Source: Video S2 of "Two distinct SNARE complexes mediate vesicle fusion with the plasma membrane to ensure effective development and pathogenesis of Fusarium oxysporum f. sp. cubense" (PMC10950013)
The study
SNAREs are proteins that help vesicles dock and fuse with target membranes. The authors delete or GFP-tag several SNAREs linked to the plasma membrane in Fusarium oxysporum f. sp. cubense tropical race 4, and test their roles in growth, spore formation, protein secretion and infection of banana.

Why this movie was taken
It is part of the live imaging of one of these proteins, FocSso1, the counterpart of the yeast SNARE Sso1. The hypha expresses GFP-FocSso1 (green); according to the methods, the construct carries the gene's native promoter and was put into the deletion mutant, giving a complemented strain. No other marker is shown. Single panel, with the hyphal tip in view. The methods describe spinning-disk confocal microscopy with a 100× oil objective. The printed clock runs from 0.837 s to 2 min 58.467 s over 78 frames, on average about 2.3 s apart. Scale bar 10 µm.

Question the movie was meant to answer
Where in the hypha is the GFP-FocSso1 signal, and does its distribution change over time, including at the tip?

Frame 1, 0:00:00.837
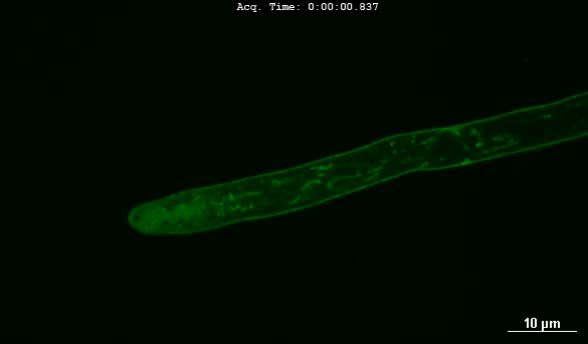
This is a growing-type hyphal cell of the banana wilt fungus, a tube built to extend at one end. In filamentous fungi generally, motors carry secretory vesicles forward along microtubules and actin, often through a vesicle cluster called the Spitzenkörper, and the exocyst tethers them at the membrane. Sso1-type syntaxins then pair with a Sec9-type partner and a vesicle SNARE to drive fusion, adding membrane, wall enzymes and secreted proteins. Here GFP reports where FocSso1 itself resides, not fusion events, and the movie tests whether that pattern shifts, especially at the apex.

At the start, FocSso1 lines the flanks of the hypha as a thin continuous rim, as expected for a plasma-membrane syntaxin. About 50 µm behind the tip it partly outlines a dim, rounded space some 5 µm across: a thin curved line joins two bright patches at opposite flanks. Sso1 also labels septa in Trichoderma (PMC12069525), but as straight plates, as in another hypha of this strain; the curve fits the edge of a large vacuole better. Elsewhere it marks puncta and short strands, which could be endosomes or other endomembranes; one marker cannot decide. The last 10 µm or so holds a diffuse pool, perhaps unresolved vesicles or soluble GFP, slightly brighter than the flank rim and interrupted by small dark spaces that are probably organelles excluding it. The apex has no strong cap, and a dark spot about 1 µm wide sits just behind it, of unknown identity. One frame cannot show whether the tip is growing.

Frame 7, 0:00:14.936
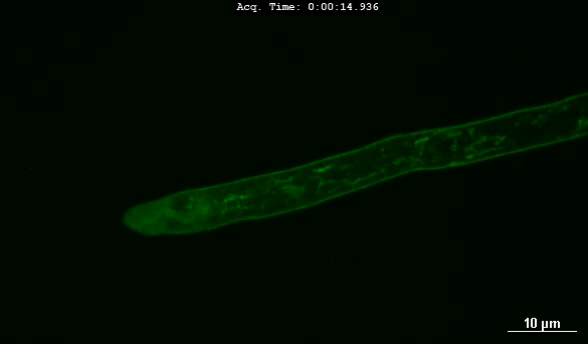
The hypha is growing at its tip. The apex advances about 0.7 µm in 14 s, roughly 3 µm/min, while the bend farther back stays put, so this is extension rather than drift. The diffuse FocSso1 pool still reaches the advancing apex, and the flank rim remains continuous. No bright cap forms, so growth here does not require a visible concentration of this syntaxin at the apex, although vesicle fusion itself is not reported. The dome looks narrower with a softer edge and loses the dark spot behind the apex; together these suggest that the tip has left the focal plane slightly. The pool also fades a little relative to the flank rim.

The cytoplasm rearranges faster than the cell surface. From about 8 s, a rounded space about 3 µm wide that lacks FocSso1 opens about 9 µm behind the tip, probably a vacuole or nucleus moving into the optical plane. The strands behind it change shape but stay in roughly the same place.

Near the bend, the dim rounded space and the curved membranes around it slide about 1.5 µm toward the tip. One flank patch moves forward with them, and the opposite one fades by 12 s. A septum is anchored to the wall and could not travel, so a vacuole-like compartment carried in moving cytoplasm is the better reading.

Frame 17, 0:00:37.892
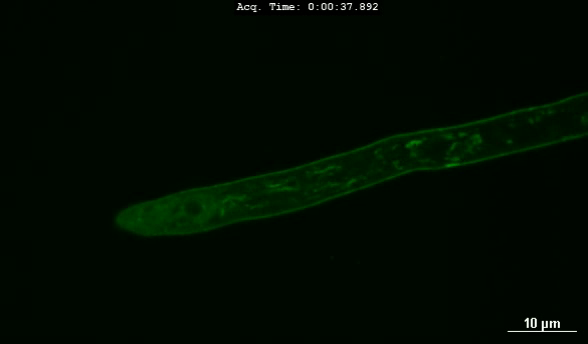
Tip growth continues at an almost unchanged rate: the apex gains about another 1.1 µm in 23 s, again near 3 µm/min. FocSso1 still lines the flanks and fills the tip diffusely without forming an apical cap, while the pool fades toward the brightness of the flank rim. Uniform bleaching alone would not change that balance.

The cytoplasm behind the apex keeps turning over. The irregular FocSso1-poor space narrows and breaks up by about 26 s. By 31 s a compact, round one about 2 µm wide lies slightly farther back and then holds its place as the apex moves on. It may be the same organelle reshaped or another entering focus; a vacuole or nuclear region remains possible.

Near the bend, the dim rounded space several micrometres across persists, with a bright strand along its front edge that becomes hooked at about 26 s and a flank patch beside it that brightens. This slightly favours vacuolar or late-endosomal membrane for some internal signal, perhaps syntaxin retrieved by endocytosis; Neurospora prevacuolar compartments form comparable, though smaller, rings and horseshoes that reshape rapidly (PMC10124863). A vacuole marker would be needed. Strands nearer the tip increasingly lie lengthwise, possibly along cytoskeletal tracks.

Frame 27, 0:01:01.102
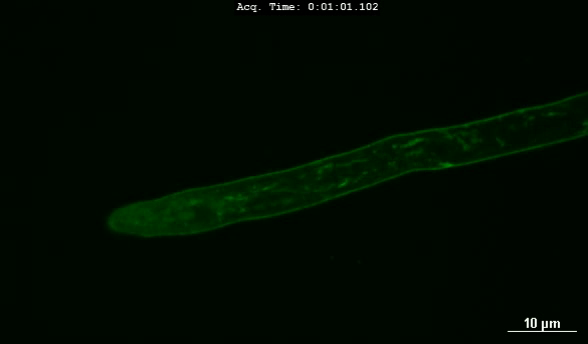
The hypha keeps extending at the same pace, its apex gaining about 1.2 µm in 23 s, near 3 µm/min. The apical dome now looks blunter than its earlier taper, either a real change in shape or a slightly different optical section. FocSso1 still lines the flanks and fills the tip diffusely, with no lasting apical cap; the pool is now about as bright as the flank rim.

The round FocSso1-poor space holds its place at first, then from about 54 s shifts roughly 1 µm rearward and loses its sharp edge. It is therefore not being carried forward with the apex over this interval, though nuclei and vacuoles can both move this way. From about 42 s, a FocSso1-positive body about 1 µm wide sits just ahead of it, possibly an endosome or other endomembrane compartment, and later shifts rearward with it, as if the two were linked or carried together.

Near the bend, the strands outlining the dim space rearrange and the outline becomes incomplete, so support for a vacuolar membrane remains weak. A bright patch on the nearby flank persists but creeps about 0.5 µm toward the tip, so it is probably a compartment lying against the plasma membrane rather than a fixed membrane domain.

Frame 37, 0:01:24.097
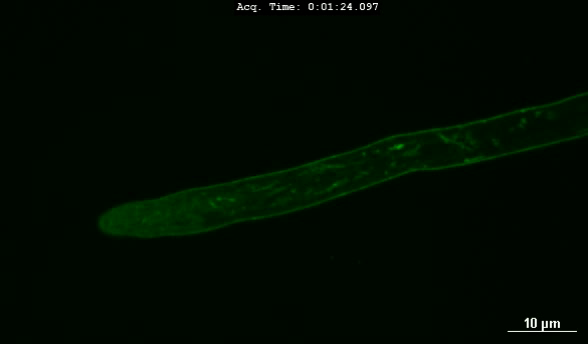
The hypha keeps elongating at slightly over 3 µm/min, its apex gaining roughly 1.2 µm in 23 s. FocSso1 still lines the flanks and fills the dome diffusely without a clear apical cap.

Behind the apex, the FocSso1-poor space loses its round outline but remains: after drifting about another 1 µm rearward it settles against one flank, some 16 µm behind the apex. The positive body ahead of it follows and then fades into the diffuse pool by 1:24. The cluster of strands bordering this pool reshapes from a branched mesh into a smaller group lying about 1 µm farther forward. The boundary may therefore travel with the tip, as organelle zones do in other growing hyphae, though rearrangement of the strands could give the same impression.

The flank patch near the bend makes the fastest movement so far. It creeps forward until about 1:17, then runs more than 4 µm rearward along the membrane in about 7 s, near 0.7 µm/s. That is far faster than growth or cytoplasmic drift, so a motor probably pulls a FocSso1-bearing compartment lying beneath the membrane. Nearby, the strand at the front of the dim space condenses into a compact bright body, with its brightest point some 2.5 µm closer to the tip, probably clustered endomembranes.

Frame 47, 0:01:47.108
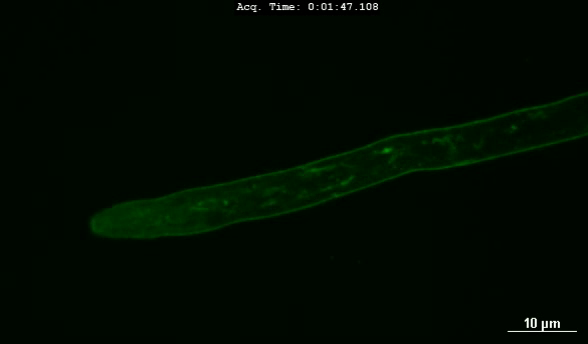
The hypha continues to elongate at about 3.2 µm/min, its apex gaining about 1.2 µm in 23 s. FocSso1 still lines the flanks and fills the dome, but its apical distribution begins to change: from about 1:42 a thin crescent roughly 2 µm across appears at the extreme apex, by 1:47 about a fifth brighter than the older flank rim and about a third brighter than the sides of the dome. The apical edge is only slightly sharper, so focus may contribute. If real, the syntaxin is becoming modestly enriched where fusion is expected.

Much of the internal FocSso1 material advances with the tip. The compact body near the bend creeps forward about 1.8 µm, while the branched strands behind it shift roughly 1.3 µm, all past a stationary bend. Internal strands along the hypha drift tipward at about 3–4.5 µm/min, close to the growth rate. Such shared, slow displacement suggests bulk forward movement of cytoplasm inside a fixed wall; endosomes drift tipward this way in growing Trichoderma hyphae (PMC12069525). Slow organelle transport is also possible. The strands bordering the tip pool now reach farther forward too, supporting a boundary that travels with the apex.

Some structures still reorganize locally: the flank patch behind the bend spreads out and dims by about 1:31 without vanishing, and a lengthwise strand ahead of the bend brightens after 1:42.

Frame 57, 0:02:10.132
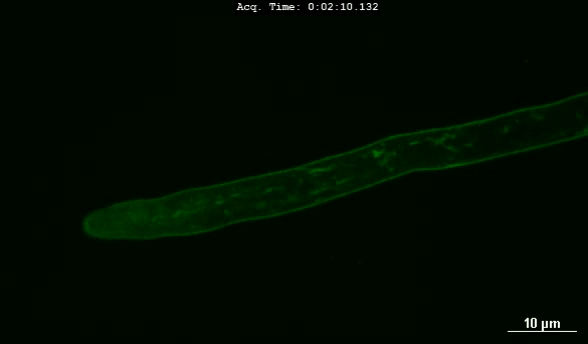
The hypha adds about another 1 µm at its apex in 23 s, so growth slows to roughly 2.6 µm/min from about 3.2. FocSso1 lines the flanks and outlines the rounded dome, and the apical crescent persists. It is sharpest near 1:51 and then stays about 20–25% brighter than the flank rim, and more so relative to the dome's sides. The syntaxin therefore covers newly made surface with a small apical enrichment, while the diffuse pool behind it keeps fading relative to the rim. Slower growth alongside a clearer crescent does not show that one causes the other.

Internal compartments drift tipward on average at about 2–3 µm/min, but not all together. The compact body near the bend creeps forward about 1.4 µm and loosens into a forked cluster. A short strand behind the bend moves up about 1.7 µm, separating from the branched group, most of which stays put. A lengthwise strand ahead of the bend also ends near its starting place, while its neighbour fades. The flank patch behind the bend creeps forward about 1 µm and brightens again. Individual compartments are probably moved along, or held by, the cytoskeleton on top of slow cytoplasmic advance. The forking could be remodelling of clustered endomembranes or a change in their orientation.

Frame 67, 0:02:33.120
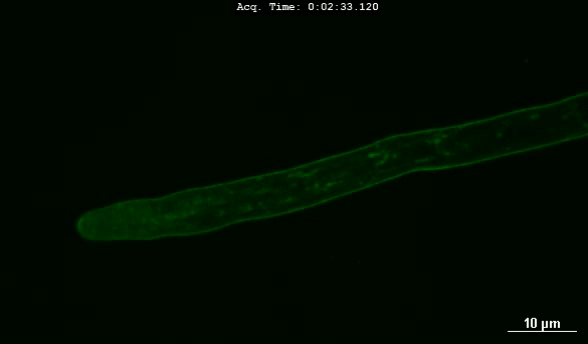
The hypha keeps extending at the reduced rate of about 2.5 µm/min, its apex gaining about 1 µm in 23 s. FocSso1 still rims both flanks and the dome. The apical crescent weakens around 2:17–2:20 but then sharpens again from about 2:24, so it fluctuates over seconds without disappearing.

The tip pool does not simply travel with the apex. Its rear border, where strands begin, shifts back and forth and ends near its starting position while the apex moves on, leaving the pool slightly longer. This weakens my earlier idea of a boundary tied to the tip.

Internal membranes still drift tipward at about 2 µm/min on average, with local departures. The forked cluster near the bend advances little and opens into several short strands, while the branched group behind it breaks into separate puncta from about 2:21. At the same time the nearby flank patch stretches into a bright segment about 4 µm long along the plasma membrane, probably a compartment extending beneath it. Ahead of the bend, the lengthwise strand now appears roughly 2 µm farther forward, with neighbouring strands lagging. Cytoskeletal transport or tethering of individual endomembranes, superimposed on slow cytoplasmic advance, probably explains this, although strands entering and leaving focus could contribute.

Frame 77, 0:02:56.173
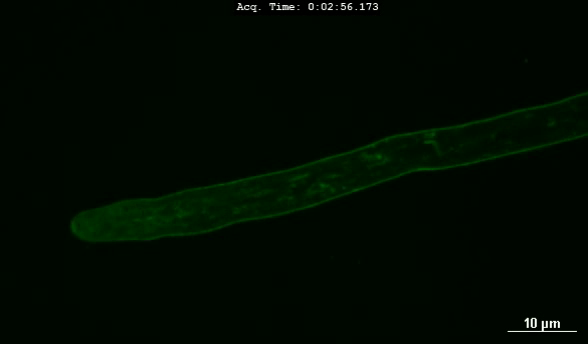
The hypha gains only about 0.8 µm at its apex in 23 s, near 2.1 µm/min, the slowest interval and about a third below the rate around 1:24. The movie does not show why growth slows. FocSso1 still rims the dome and flanks, and the apical crescent varies but remains, about 20–25% brighter than the flank rim and more than 40% brighter than the dome's sides by 2:56. After roughly 8 µm of growth, the syntaxin covers new surface with a modest, lasting apical enrichment.

The tip pool becomes more mottled, with small FocSso1-poor spots, including one just behind the apex by 2:56. These are probably organelles excluding the protein; a Spitzenkörper cannot be identified without a marker. Puncta again reach forward toward the pool, so its earlier lengthening did not last.

Near the bend, the forked cluster draws back into a compact body without advancing. Behind it, signal I described as separate puncta reappears from about 2:44 as one hooked strand that shifts slightly tipward, so that breakup was reversible, through endomembrane remodelling or tubules leaving and re-entering focus. The long flank segment shortens at its rear to about 2.5 µm.

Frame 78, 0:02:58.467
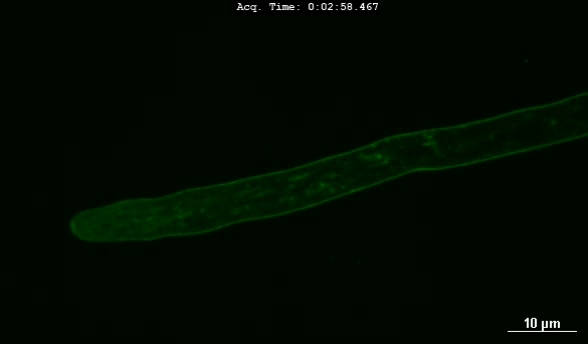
Little changes in these last 2.3 s. At its recent pace of just over 2 µm/min the apex should gain only some 0.1 µm, too little to measure here. FocSso1 still rims the flanks and dome, with the small crescent present at the apex and a dimmer diffuse pool behind it.

The endomembranes near the bend reshape without travelling. The hooked strand and the patch between it and the flank now look joined into one branched structure reaching the plasma membrane. It may be a tubule contacting the surface, or separate membranes overlapping in the optical section. The compact body is already drawing out again into a curved strand with a short rear segment, so its compaction was brief.

Over the whole movie, FocSso1 stays broadly distributed along the plasma membrane as the hypha grows, while the balance shifts modestly from the diffuse tip pool toward the rim and, late, toward the extreme apex. That fits a syntaxin available along the surface with some concentration where vesicles probably dock. In yeast the exocyst subunit Sec3 binds Sso2 and is thought to recruit it to such sites (PMC9427108), but neither vesicles nor tethers are labelled here.

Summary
The hypha grows by adding membrane and wall at its apex. In filamentous fungi generally, vesicles carried forward are tethered there and fused through Sso1-type syntaxins and partner SNAREs. This movie shows FocSso1's location, not fusion itself.

From 0:00.8 to 2:58.5 the apex advances about 8.3 µm past a stationary bend, at about 3.2 µm/min up to 1:47.1 and then slowing to about 2.1–2.6. FocSso1 lines the flanks throughout and also covers the new surface. The diffuse pool in the tip falls by about a third relative to the flank rim. From about 1:42 a thin crescent some 2 µm wide forms at the extreme apex; it fluctuates but persists to the end, about 20–25% brighter than the flank rim.

Behind the pool, FocSso1-positive puncta and strands, probably endomembranes, rearrange within seconds. They drift tipward on average at close to the growth rate, as expected for cytoplasm advancing with the tip, but individual compartments stall, reshape or outrun this drift. One patch beneath the flank runs more than 4 µm rearward in about 7 s near 1:20. A FocSso1-poor space, round at 0:37.9, drifts rearward as the tip advances and settles against one flank by 1:24, where it remains. The curved signal near the bend at the start edges a dim, vacuole-like space and moves with the cytoplasm.

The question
The movie answers this largely. The location is clear: FocSso1 lies along the plasma membrane, in internal puncta and strands, and in a diffuse pool at the tip, as at 0:00.8 and 0:37.9. The broad pattern persists, but it does change at the tip: the pool dims relative to the rim (0:00.8 against 2:33.1), and a modest apical crescent appears and lasts (1:47.1, 2:33.1, 2:58.5). Internal signal rearranges continually.

It cannot identify the compartments, separate vesicles from soluble GFP, or show where fusion occurs. All signal dims, probably through bleaching, so absolute amounts cannot be judged; uniform bleaching would not change the ratios, though unequal bleaching or a shift of focus at the tip could. One optical section of one hypha limits generality.

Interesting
1. The apical 10–15 µm holds diffuse FocSso1 and few strands. Its rear border fluctuates, and the pool loses signal faster than the rim. It could be a vesicle-rich zone supplying the membrane, or soluble GFP that bleaches differently. The zone and its relative decline are clear; content and cause are uncertain. Co-image a secretory Rab and FM4-64, and compare with soluble GFP.

2. Two kinds of internal motion coexist. The compact body near the bend advances roughly 5 µm, mostly between about 1:10 and 1:56, whereas the flank patch runs rearward at about 0.7 µm/s. Slow cytoplasmic drift plus motor transport of endosomal or vacuolar membranes could explain both. I am fairly sure of the movements, less of the compartments. Use endosome and vacuole markers in z-stacks, with and without microtubule or actin drugs.

3. The crescent emerges shortly before growth slows by about a third, and the dome, tapered and soft-edged at 0:37.9, becomes rounder. FocSso1 might collect at the docking site as delivery or fusion changes, but part of the shape change and brightening may come from focus. I am fairly sure of the crescent and the slowing, not of any link. Image exocyst and Spitzenkörper markers in three dimensions during longer growth.

